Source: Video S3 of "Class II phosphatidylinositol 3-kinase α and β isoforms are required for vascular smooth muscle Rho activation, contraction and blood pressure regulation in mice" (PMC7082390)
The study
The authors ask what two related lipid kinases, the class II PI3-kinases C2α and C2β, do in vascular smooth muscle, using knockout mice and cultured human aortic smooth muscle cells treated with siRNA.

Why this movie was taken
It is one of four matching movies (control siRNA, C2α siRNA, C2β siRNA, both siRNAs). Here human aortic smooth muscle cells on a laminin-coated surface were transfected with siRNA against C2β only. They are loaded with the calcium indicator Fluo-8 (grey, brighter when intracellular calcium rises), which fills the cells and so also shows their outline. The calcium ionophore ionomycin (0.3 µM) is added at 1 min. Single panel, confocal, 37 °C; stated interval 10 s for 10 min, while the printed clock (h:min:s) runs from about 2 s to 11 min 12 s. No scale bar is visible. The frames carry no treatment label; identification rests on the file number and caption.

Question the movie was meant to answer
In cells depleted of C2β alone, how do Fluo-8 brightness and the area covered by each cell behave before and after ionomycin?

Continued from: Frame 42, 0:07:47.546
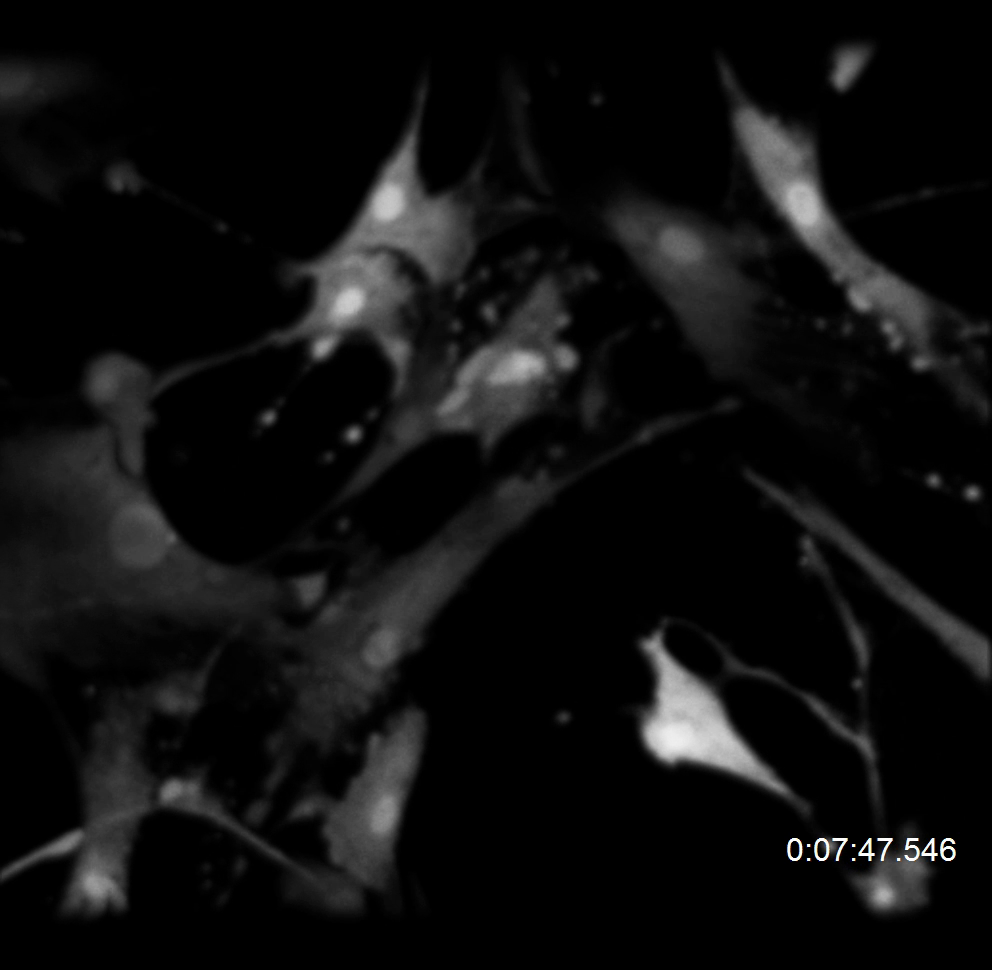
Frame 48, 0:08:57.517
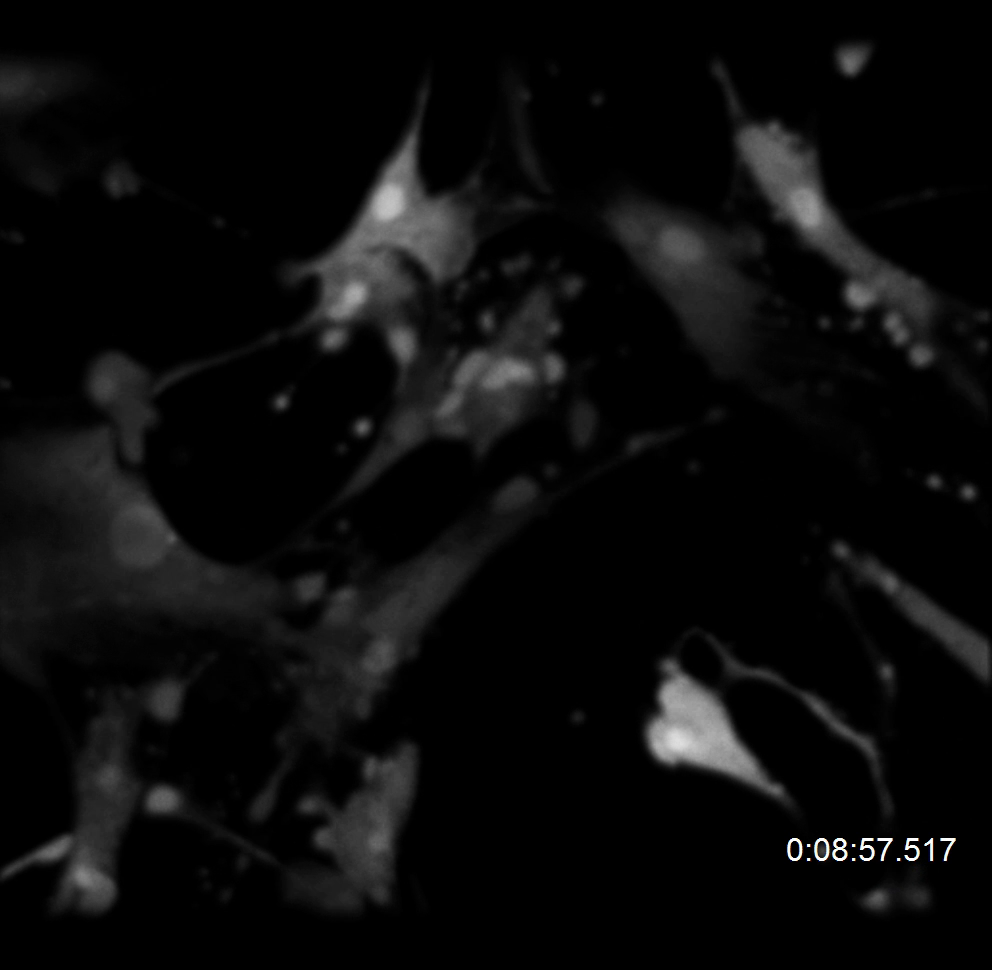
The cells are still contracting, and the spindle cells now give up real length. The spindle on the right, whose tip had only edged back, retracts steadily from about 8:00 and ends in a rounded, beaded tip; this gradual withdrawal suggests progressive peeling from laminin under sustained myosin tension rather than one sudden release. The central spindle's distal arm thins to a thread while cytoplasm collects in an oval swelling, clear by about 8:22. Its main body stays extended, so this is local arm collapse more than whole-cell shortening.

The long arm curving across the lower-left cell parts by about 8:12, one piece gathering into a round bulb. The star-shaped cell loses most of its upper stub and becomes lobed, and the lower central cell draws down its upper end. The lower-right cell is reduced to two fading pieces at the edge of the field, so some of it has probably withdrawn out of view. Blebs enlarge into spheres along the upper right cell, with new ones at its top, strengthening the case for cortical failure or calcium injury alongside contraction.

Fluo-8 declines in many cells, including well-focused ones, through extrusion, bleaching or dye leakage, yet area keeps falling. The broad cell still holds its area, so the response without C2β remains uneven.

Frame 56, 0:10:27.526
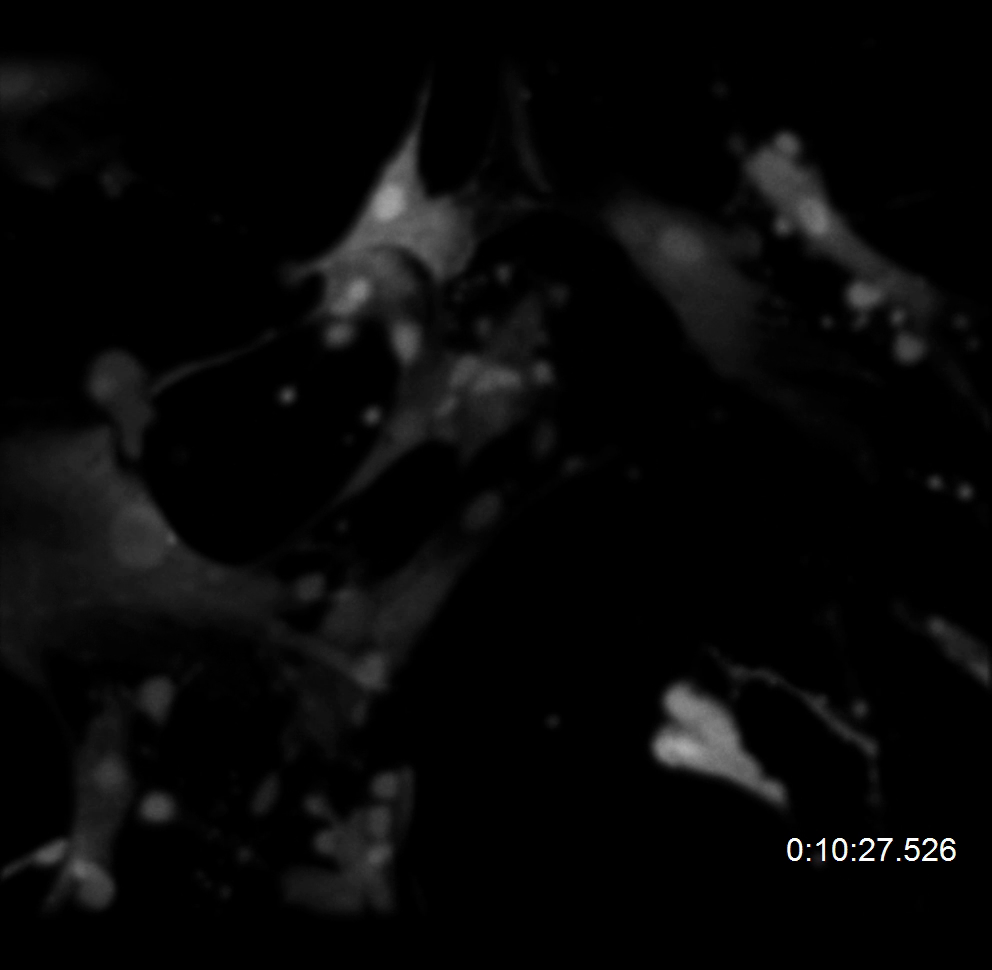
The cells are now losing length and fragmenting together, more than nine minutes after ionomycin. The right-hand spindle keeps withdrawing, though more slowly than in the minute before 9:00, which extends the progressive peeling from laminin. The central spindle's outer arm fades to a few remnants, and its oval swelling moves back toward the body. The bright star-shaped cell shortens its tail to a blunt end while the cleft between its two lobes deepens, consistent with sustained cortical contraction. Its side bead creeps toward it until about 10:02, then springs back outward by 10:27 while the cell stays put. That recoil suggests an unseen thread to the cell has snapped, leaving the bead held by an outer tether.

The lower central cell's right side breaks into a row of rounded blebs, and the upper right cell loses its thin upper arm and forms a larger bleb in its place. Membrane is probably separating from a weakened cortex under myosin pressure, so lost area now mixes contraction with calcium injury.

Fluo-8 keeps falling, even in cells that hold their shape, so extrusion, bleaching or leakage probably contributes; dimming also exaggerates the loss of thin processes. The broad cell and the spread cell at upper centre barely shrink, so the response without C2β remains uneven.

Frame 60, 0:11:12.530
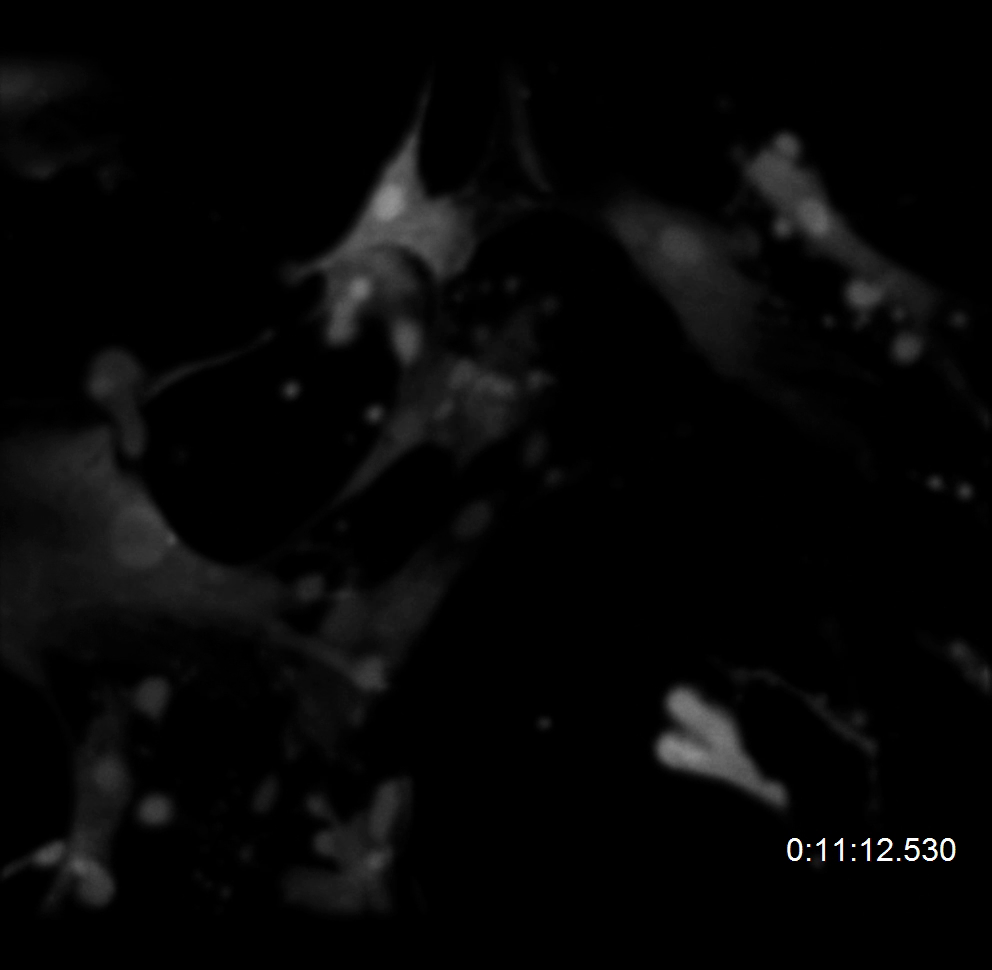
Contraction and cortical remodelling continue to the end of the movie, about ten minutes after ionomycin, but large retractions have become few. The right-hand spindle still withdraws its tip, and the central spindle's oval swelling creeps toward the body. The bright star-shaped cell holds its tail while the cleft deepens and its lobes slim, so cortical tension probably now reshapes it more than it shortens it.

In the lower central cell the upper two blebs of the row join into one smooth, elongated lobe by 10:47, while the lowest stays separate, so neighbouring blebs share cytoplasm once they meet. In the upper left cell the small bulb joins the bright nuclear region. Fluo-8 fades further in the compact central cell and thin processes, where leakage or bleaching is as likely as calcium extrusion.

Cells depleted of C2β alone thus raised calcium and, minutes later, most lost area, though the broad cell, the spread upper-centre cell and the pointed cell above the upper left one barely shrank. Remaining C2α may support this response; judging any deficit, and how much is injury, requires the matching movies.

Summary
In smooth muscle, raised calcium activates myosin through calmodulin and myosin light chain kinase, Rho-ROCK signalling restrains myosin phosphatase, and adhesions to laminin resist the resulting pull. These C2β-depleted cells stayed quiet and extended until ionomycin was added at 1 min. After a brief dimming at 1:12, probably a focal shift, Fluo-8 rose in most cells after about 1:22, reached a plateau near 1:57 and was sagging in some cells by 3:17, with outlines almost unchanged. Shortening began in thin processes at about 4:02–4:47, spread to several cell bodies by 6:17, and reached the long spindle cells between 7:47 and 10:27. Arms often gave way in steps, as if tension broke adhesions one at a time, while the right-hand spindle peeled back steadily. Blebs appeared alongside, and by 8:57 the lower-right cell had withdrawn to fading pieces at the edge of the field. Fluo-8 then fell widely while area kept shrinking. By 11:12 the star-shaped cell was a compact, two-lobed body, yet the broad cell, the upper-centre cell and the pointed cell above the upper left one had barely shrunk.

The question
Before ionomycin, Fluo-8 and cell area were both nearly stable (0:02–0:57). Afterwards Fluo-8 rose within about half a minute, stayed high for a few minutes and later declined (compare 0:02, 3:17 and 11:12). Area hardly changed at 3:17, then fell in most cells, by roughly 40% in the star-shaped cell and strongly in the spindle cells and the visible part of the lower-right cell (6:17, 8:57, 11:12). The movie answers this clearly in kind: calcium rises first and area falls minutes later. It answers only partly in amount, because blebbing, dimming and focus blur the outlines and Fluo-8 is not ratiometric. In the matching movies, control cells also shorten, bead and bleb after their calcium rise, whereas cells depleted of both kinases brighten yet mostly keep their outlines. C2β loss alone therefore does not abolish the response, and C2α may suffice for it; with one field each, a partial deficit cannot be judged.

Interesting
First, shortening lags the calcium rise by over two minutes and continues as Fluo-8 falls. Slow phosphatase inhibition or gradual adhesion failure could explain this. I am confident of the lag, not its cause; traction force microscopy, timed phospho-light-chain staining and ROCK inhibition would separate them.

Second, blebs and fragments accompany shortening, and control cells show them too, so they are not peculiar to C2β loss. Some "contraction" may be calcium injury, calpain cleavage or cortical failure. The blebbing is clear, lysis is uncertain; try propidium iodide, blebbistatin, a calpain inhibitor and a vehicle control.

Third, cells sharing one dish respond very differently: the broad cell brightened but kept its area, and the little cell above it brightened later than its neighbours. Stronger adhesion, a less contractile phenotype or uneven knockdown could be responsible. I am fairly sure of the difference, with few cells to judge from; staining the same cells afterwards for vinculin, smooth muscle myosin, C2α and C2β would test it.

